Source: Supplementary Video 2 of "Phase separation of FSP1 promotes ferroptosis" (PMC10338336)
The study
FSP1 helps protect cells against lipid peroxidation, alongside the enzyme GPX4. The authors screened for small molecules acting against human FSP1, selected icFSP1, and ask how it acts in cells.

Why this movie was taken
To follow tagged FSP1 and the state of the same living cells during treatment. The cells are Pfa1 mouse fibroblasts lacking Gpx4 and stably expressing human FSP1 fused to the blue fluorescent protein mTagBFP. They were prestained with Liperfluo (lipid hydroperoxide sensor, GFP filter set) and kept in medium with propidium iodide (stains nuclei only when the plasma membrane is leaky; RFP filter set). A label-free refractive-index image is also recorded. The single panel appears to be an overlay; blue is probably hFSP1–mTagBFP, but the overlay colours are not stated. icFSP1 (10 µM final) is added after the first image. One image every 10 min; printed clock, read as h:min, runs from -00:10 to 04:50. Scale bar 10 µm.

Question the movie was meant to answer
After icFSP1 is added, do the distribution of hFSP1, the Liperfluo signal or the propidium iodide signal change, and if so, when relative to one another?

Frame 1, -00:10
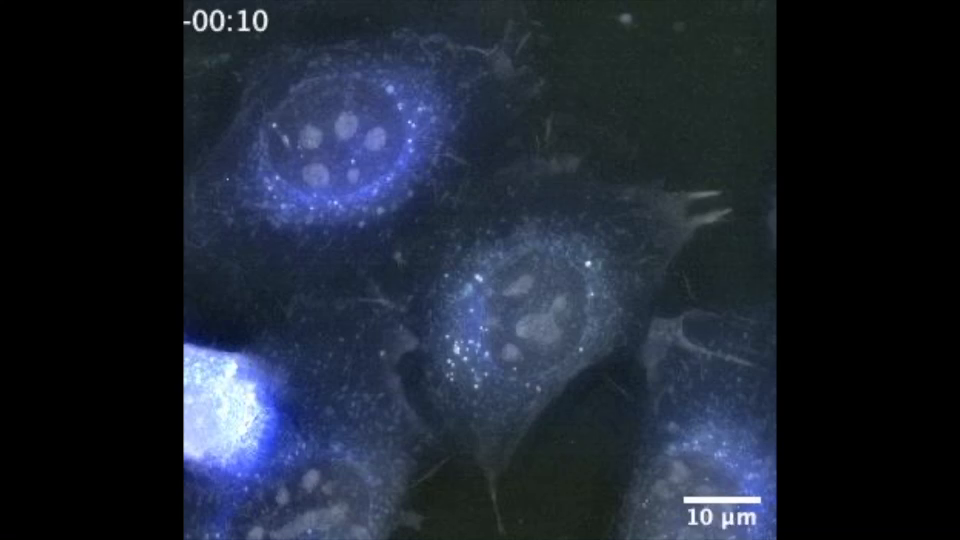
These Gpx4-deficient fibroblasts lack the enzyme that detoxifies phospholipid hydroperoxides, so their survival probably rests heavily on the introduced human FSP1. In other work, FSP1 is held on membranes by an N-terminal myristoyl anchor and uses NAD(P)H to regenerate reduced coenzyme Q10 and vitamin K, which stop lipid radical chains [PMC9708954]. If that protection fails, iron-driven peroxidation can spread through the membranes until the plasma membrane ruptures, which is ferroptosis. Adding icFSP1 will test whether FSP1 changes its distribution, and whether this precedes lipid oxidation (Liperfluo) and membrane leakage (propidium iodide).

Before treatment, most cells look healthy: they are flat and spread, with thin adhesive processes and oval nuclei containing distinct nucleoli. The probable FSP1–mTagBFP signal forms a diffuse haze, brightest around the nucleus, consistent with endomembranes. It is weaker but not absent over the nucleus, at roughly 60% of the perinuclear level in the upper cell; part of this may come from membrane above and below. FSP1 is strong in the upper cell but weaker in the central one, where it concentrates in a patch beside the nucleus. The small bright perinuclear granules are probably lipid droplets or other dense vesicles seen by refractive index, although some could contain FSP1; they are a baseline to remember. No nucleus shows evident propidium iodide staining, and Liperfluo signal is close to background. The compact, very bright cell at the edge is already rounded, perhaps mitotic or unhealthy.

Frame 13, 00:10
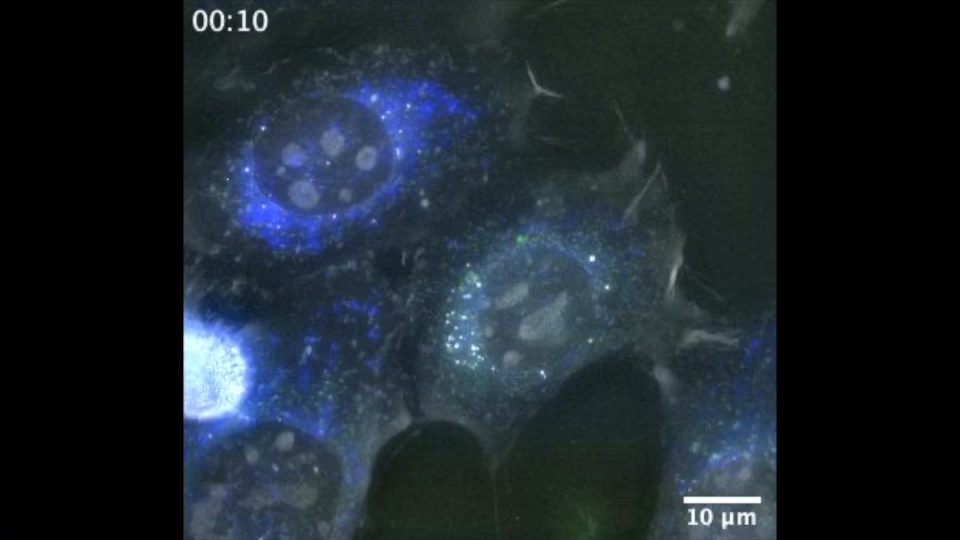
Human FSP1 appears to be leaving its diffuse pool and gathering into denser assemblies, within minutes of icFSP1 addition. In the upper cell, the probable FSP1–mTagBFP haze is already patchier at 00:00. By 00:10 it forms coarse, bright accumulations on opposite sides of the nucleus, while the cytoplasm between has darkened. Small separate clumps also emerge in the spread cytoplasm of the cell beside the rounded one. In the weakly expressing central cell, the perinuclear patch instead fades, leaving faint specks.

This speed favours redistribution of existing protein over new synthesis: FSP1 may be self-associating, or its membranes may be clustering. A focus shift could sharpen some structures. The dense granules remain largely distinct from the new patches, supporting vesicles or droplets rather than FSP1.

Liperfluo signal also starts to rise, faintly and diffusely around the central nucleus as well as in a few specks, while the cell's refractive index and FSP1 signal do not increase. Lipid oxidation may therefore begin as soon as FSP1 rearranges, although the focus shift or light exposure could contribute to so small a change. Nuclei remain free of evident propidium iodide and nucleoli intact, so FSP1 rearrangement precedes any detectable membrane failure.

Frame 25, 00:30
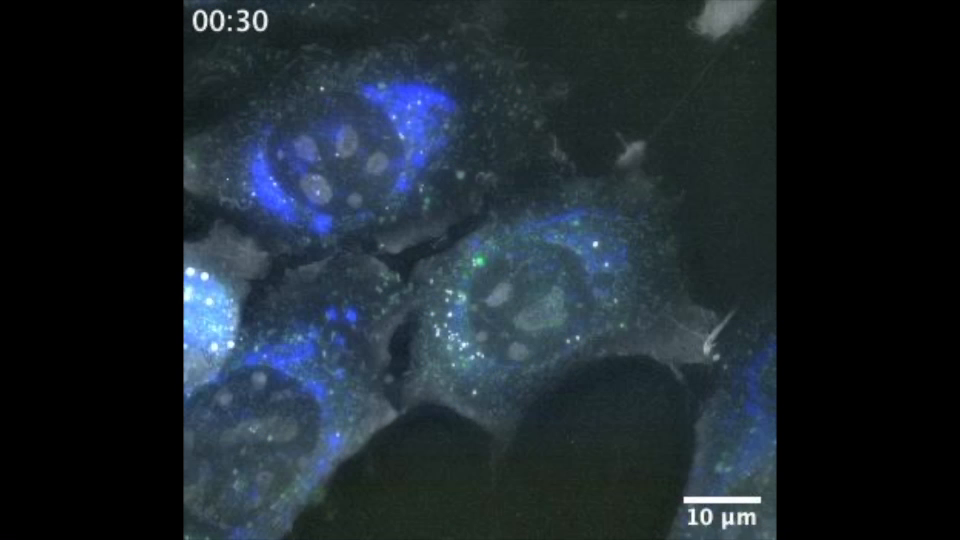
Human FSP1 is now condensing: scattered material merges into fewer, denser and smoother bodies. In the cell beside the rounded one, the string of small clumps at 00:10 becomes short, thick pieces by 00:20 and two compact, round bodies by 00:30. In the upper cell, the coarse perinuclear accumulations tighten into sharp-edged masses flanking the nucleus, with a rounded body nearby, as the remaining cytoplasm loses FSP1 signal. Coalescence followed by rounding suggests liquid-like condensates, because surface tension would drive both, although clustered membranes remain possible and fusion is not directly resolved.

In the weakly expressing central cell, FSP1 signal reappears as a perinuclear strand and patch, so its earlier fading was probably partly focus rather than loss.

The cells also shift their margins, opening gaps between neighbours; this could be ordinary motility. In the central cell the faint diffuse Liperfluo signal gained by 00:10 is held, with one brighter persistent spot, and the upper cell's perinuclear zone gains a little; nuclei show no evident propidium iodide. Any lipid oxidation at this stage is therefore slight, and condensation clearly precedes rupture.

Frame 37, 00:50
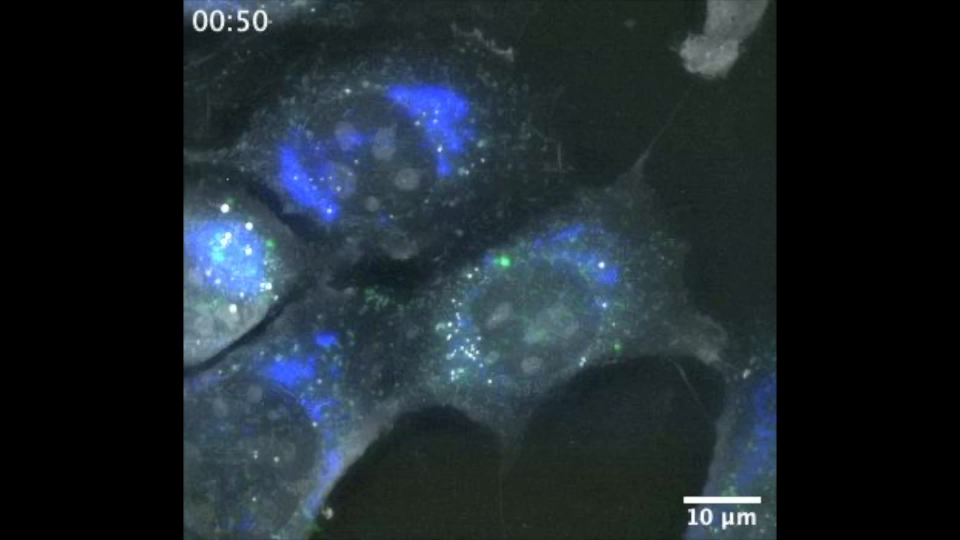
Human FSP1 continues to coalesce. In the cell beside the rounded one, a single oblong body replaces the two neighbouring round ones by 00:40 and persists at 00:50, while the looser perinuclear strand gathers into a denser mass. This strengthens the case for fusion, though ten-minute sampling misses the contact itself and one body could have moved out of focus. Even the weakly expressing central cell now shows small, denser patches along its nucleus.

In the upper cell, the large masses barely change and stay elongated. They may be too viscous to round up, confined by the nucleus and organelles, or attached to membranes; these images cannot distinguish these.

The compact edge cell advances between its neighbours and reveals a thin, intact margin, so it is probably a motile, thick cell rather than a mitotic or dying one, as first suggested.

Liperfluo signal climbs by about half in the central cell from 00:30 to 00:50, diffusely around the nucleus, although the cell is still spread and its mean refractive index rises only about a tenth. Crowding of the dye explains little of this, so slow lipid oxidation is likely, probably on perinuclear endomembranes; in other work, peroxidation begins in the ER before the plasma membrane [PMC10232733]. Nuclei show no evident propidium iodide, so membranes remain intact while hydroperoxides build up.

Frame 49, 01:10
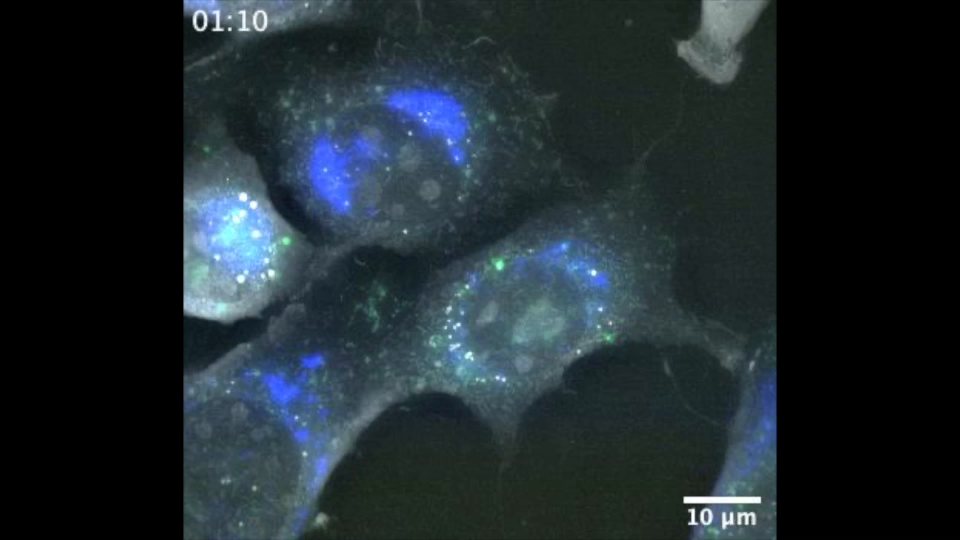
Human FSP1 has largely finished its rapid gathering, and its condensed bodies now mainly move and deform with the cells. In the upper cell, the nucleus and its nucleoli shift about 3 µm away from the advancing edge cell. The FSP1 mass on the trailing side travels with them, while the one on the leading side stays put and becomes a smoother crescent. This favours soft material confined beside the nucleus, although a change of focal plane could contribute.

In the lower cell, the oblong body has still not rounded and the larger mass remains irregular. These bodies are therefore probably viscous, gel-like or membrane-bound, which tempers the earlier simple liquid reading. The edge cell retains a broad perinuclear FSP1 haze, so the response differs between cells or is obscured by its thickness.

That cell also pulls away from its lower neighbour, with its margin intact. Besides its scattered specks, the diffuse Liperfluo signal edges up further around the central and upper nuclei, while nuclei show no evident propidium iodide. Slow lipid oxidation therefore probably continues behind plasma membranes that still exclude the dye 70 minutes into the clock.

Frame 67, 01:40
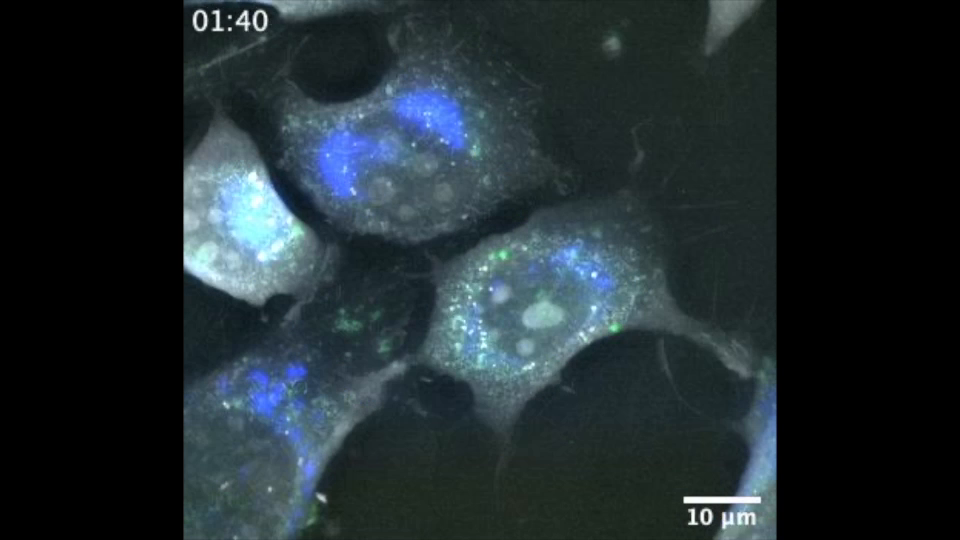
The cells are beginning to pull in and thicken, while FSP1 stays condensed. The central cell draws back from its lower neighbour, opening a gap by 01:40. Its cytoplasm becomes denser and more granular, and its nucleoli stand out more. The upper cell's margin also retracts around a widening round gap. Rounding by contractility or weakened adhesion would concentrate cell material this way; it could be early stress or ordinary motility, and a focus shift may add contrast.

Liperfluo signal goes on rising in the perinuclear cytoplasm of the central and upper cells, continuing the slow increase that began soon after icFSP1. Summed over the central cell it grows by about a fifth, but refractive index grows by about a third at the same time, so at this stage thickening could account for much of the gain. The edge cell's perinuclear FSP1 zone also takes on a Liperfluo-like look, largely because dense material accumulates over it.

FSP1 in the upper cell keeps its two perinuclear masses, whereas in the lower cell the larger mass looks more lobed, so gathering is not simply progressive fusion. Nuclei show no evident propidium iodide, so plasma membranes still appear to exclude it.

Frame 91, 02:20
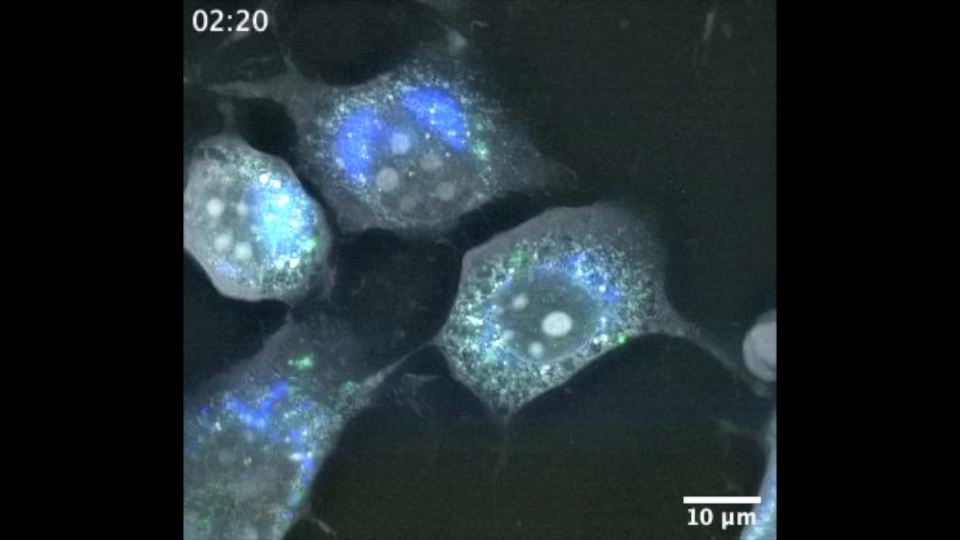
The central cell's cytoplasm is turning foamy, a sign that its internal compartments are under stress. Small, round, low-refractive-index spaces appear among its granules by 02:00 and spread around the nucleus by 02:20. They are probably watery vacuoles, such as swollen ER or endosomes, since lipid droplets would be dense. Lipid damage that disturbs ion and water balance could cause this, though macropinocytosis is an alternative. The edge cell develops a similar texture at its periphery by 02:20, while its process thins to a strand and its outline rounds. Together with the upper cell's continued shrinkage, this makes early stress more likely than ordinary motility.

Liperfluo signal climbs by about 40% in the edge cell's perinuclear zone, more than the refractive index there, and edges up in the central and upper cells, so oxidation probably advances without a sudden surge. FSP1 keeps its two masses in the upper cell and rearranges into branched clumps in the lower one. Nuclei still lack evident propidium iodide, so these changes precede detectable plasma-membrane leakage.

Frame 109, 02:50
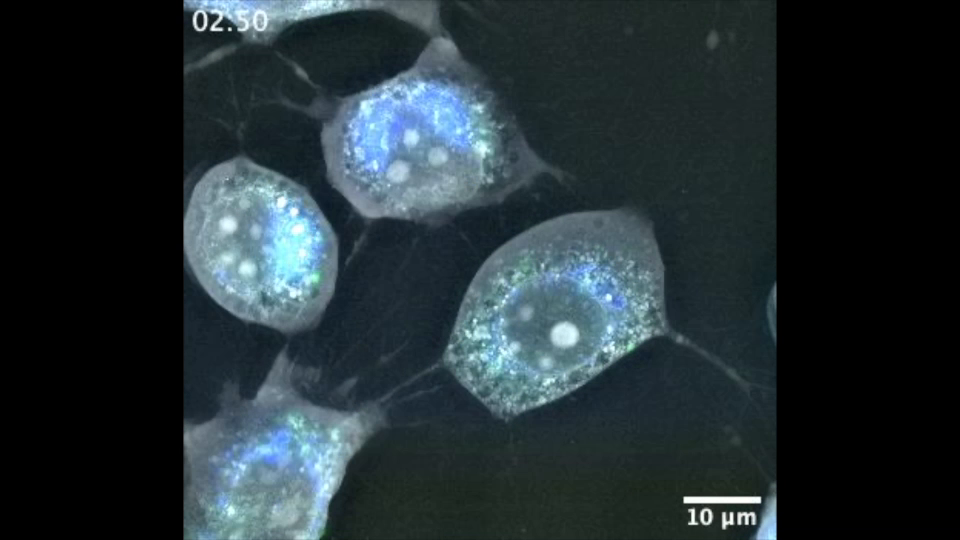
The cells are now losing their spread shape together, which strengthens the case for stress over ordinary motility. The lower cell's broad lamella narrows gradually to 02:40, then collapses by 02:50 into a thick, ragged margin, leaving thin retraction fibres still stuck to the substrate. The upper and edge cells become compact, and the central cell takes on a smooth, taut outline held by thin strands. Contractility, weakened adhesion or early swelling could each contribute.

Human FSP1 changes texture as this happens. In the upper cell, the two sharp-edged masses become grainy and mixed with bright granules from 02:40; the lower cell's branched clumps blur into a speckled perinuclear patch by 02:50. The condensates may be fragmenting, or thickening may simply stack vesicles over them.

The upper cell's perinuclear zone also turns more Liperfluo-like, perhaps spreading oxidation, though crowding could concentrate the dye. Nuclei still lack evident propidium iodide, so retraction precedes detectable membrane leakage.

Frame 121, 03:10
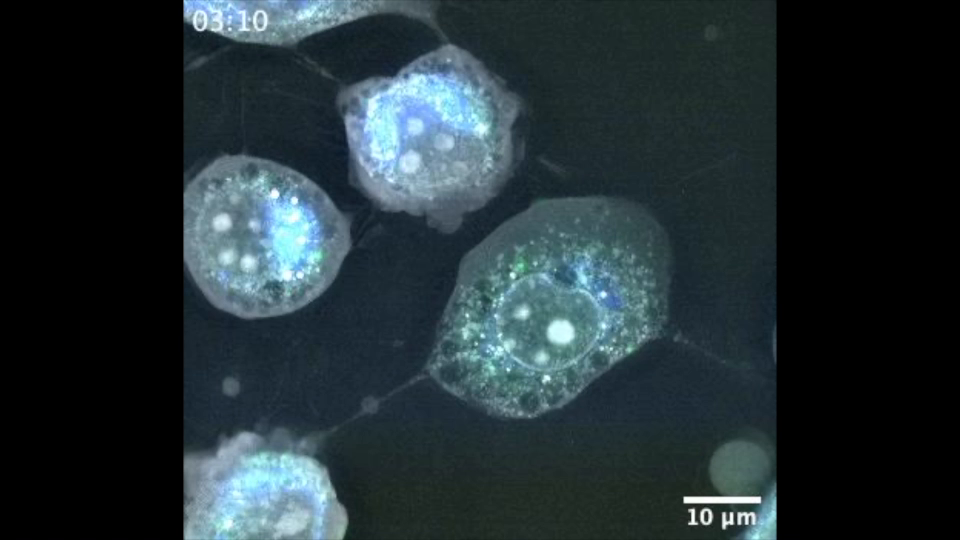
The cells pass from retraction into blebbing and swelling, as expected when the membrane and its cortex fail together. The lower cell detaches and erupts in blebs by 03:00, leaving a bead on a retraction fibre. The upper cell starts blebbing then too, and more strongly by 03:10. Blebs form where pressure lifts membrane off the actin cortex, so contraction or water entry could drive them.

The central cell does not bleb. By 03:10 its peripheral cytoplasm loses refractive index, its vacuoles enlarge and its nuclear envelope stands out sharply. Its cytosol is probably being diluted by incoming water or leaking out, suggesting a failing barrier. A faint Liperfluo-like tint now extends across its cytoplasm.

Perinuclear zones in the upper and lower cells become more Liperfluo-like, though rounding still crowds the dye. The upper cell's two FSP1 masses remain recognisable, so stacked vesicles explain their earlier graininess better than fragmentation. No nucleus shows evident propidium iodide, so small solutes may be crossing before detectable dye entry.

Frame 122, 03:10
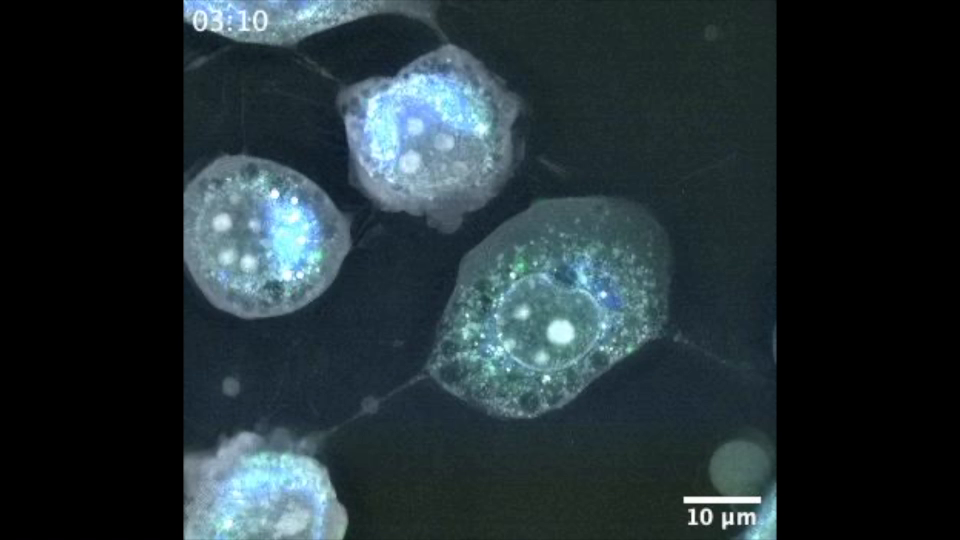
The system did not visibly change: both frames carry the same 03:10 clock and show the same cell state, so no biological time has been sampled. The persisting blebs, vacuoles and FSP1 masses therefore say nothing about how stable these structures are.

At this one moment, the neighbouring cells are at different stages of injury. The central cell has pale, diluted-looking peripheral cytoplasm and a sharply outlined nucleus, whereas the upper and lower cells are blebbing but still have dense cytoplasm. The edge cell is rounded with a smooth margin. The central cell also has the weakest FSP1 signal, so it may have had the least protection to lose, though one cell cannot establish that link. No nucleus shows evident propidium iodide, so the order so far stands: FSP1 condenses while Liperfluo begins a slow rise, shape fails hours later, and dye entry is not yet detected.

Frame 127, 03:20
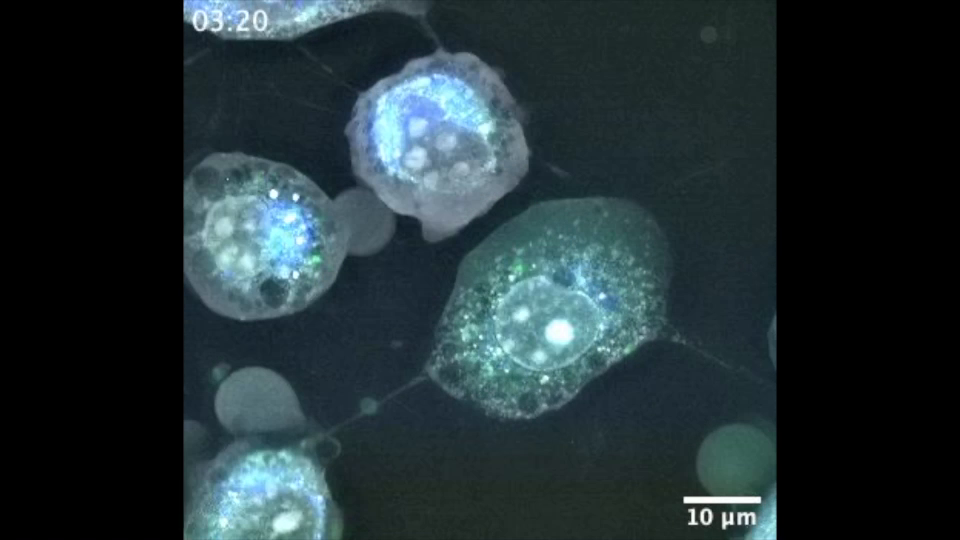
The cells now move from many small blebs to a few large balloons, as expected when membrane pulls free of a failing cortex and water enters. The lower cell's cluster of blebs is replaced by one smooth balloon about 11 µm across, and the edge cell extends another beside the upper cell. The edge cell also gains large vacuoles in paler cytoplasm, repeating the central cell's earlier change. The upper cell keeps dense cytoplasm and only broad lobes, so it lags.

Liperfluo signal, rising slowly until now, jumps by about 40% in the central cell and spreads across its organelle-poor periphery, the bead on its fibre and a nearby balloon. The central cell has not rounded further and its mean refractive index is unchanged, so crowding explains little. Advancing lipid oxidation, perhaps now reaching the plasma membrane, is likely, though oxidised dye may also redistribute.

FSP1 remains condensed in the upper and edge cells, while the central patch fades. Propidium iodide probably makes its first faint entry in the same interval: the edge nucleus, no brighter than its cytoplasm at 03:10, now stands out from it, and the central nucleoplasm and main nucleolus brighten while the cell's peripheral refractive index stays flat. Ballooning, the Liperfluo jump and first leakage thus fall within 10 min of one another, too close to order. The upper nucleus stays dark.

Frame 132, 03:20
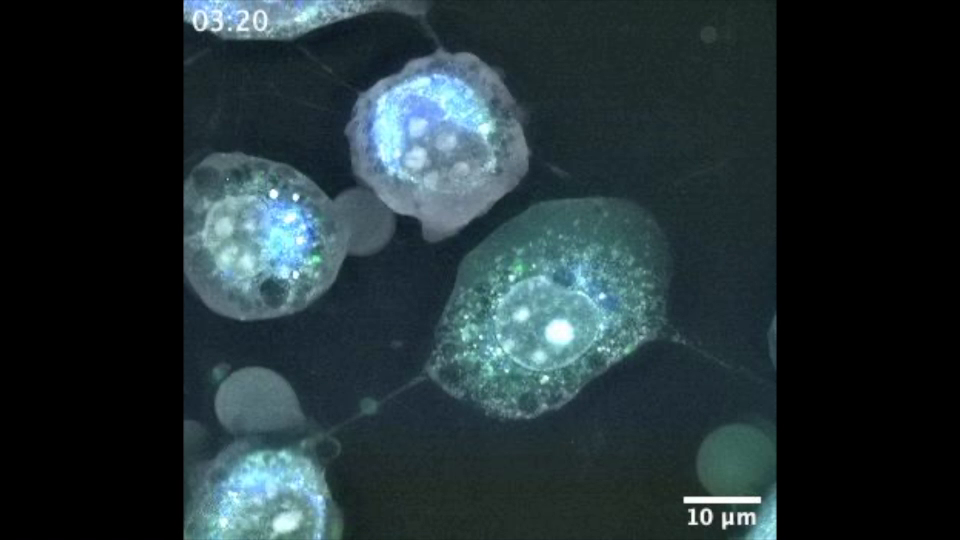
The system did not visibly change: both frames carry the same 03:20 clock and show the same cell state, so no further biological time has been sampled and the balloons' persistence says nothing about their stability.

At this one moment, ballooning and Liperfluo signal are not tightly coupled. The balloons on the edge and lower cells carry only weak Liperfluo signal, whereas the central cell's smooth periphery and the separate balloon beyond it are diffusely labelled. Cortical failure can therefore probably produce a balloon without a strong local Liperfluo rise. The diffuse signal also fills regions with few visible organelles, so it may come from the overlying plasma membrane or from oxidised dye released into the cytosol; it does not pinpoint where lipids oxidise.

The upper cell keeps abundant FSP1 around its nucleus and dense cytoplasm, and its nucleus shows no evident propidium iodide. The edge nucleus, by contrast, is already brighter than its own cytoplasm and the central nucleus has brightened, so dye entry has probably begun in the cells that are ballooning or already pale.

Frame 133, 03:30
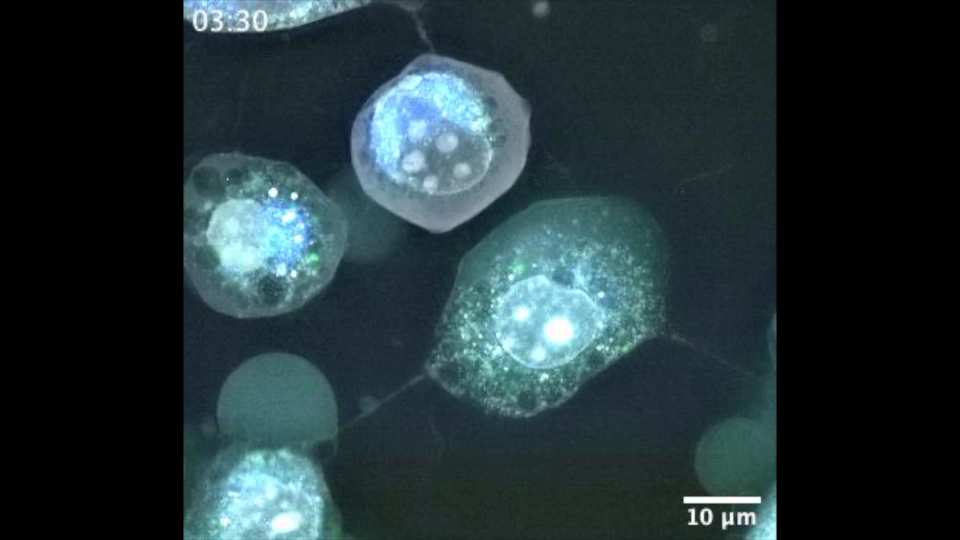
The plasma membrane is probably now failing as a barrier in the most injured cells. Nuclear signal rises strongly in the central, edge and lower cells, filling the nuclei and strengthening at the nucleoli, while the upper cell's nucleus stays dark. That selective pattern fits propidium iodide reaching DNA and RNA, although the overlay's colours are not stated and oxidised Liperfluo spilling into the nucleus is an alternative. If it is propidium iodide, the faint first rise at 03:20 in the edge and central nuclei was its start, so dye entry comes within about 10 min of ballooning.

The lower cell's balloon widens from about 11 to 16 µm and gains a Liperfluo-like tint. The edge cell's balloon also takes on the tint but fades and blurs, suggesting diluted contents or a focus shift. Balloons can thus become labelled after they form.

The upper cell still lags: its lobes merge into a smooth, organelle-free rim and its nuclear envelope sharpens, but its cytoplasm stays dense. It keeps its FSP1 masses, whereas the central cell's patch fades further.

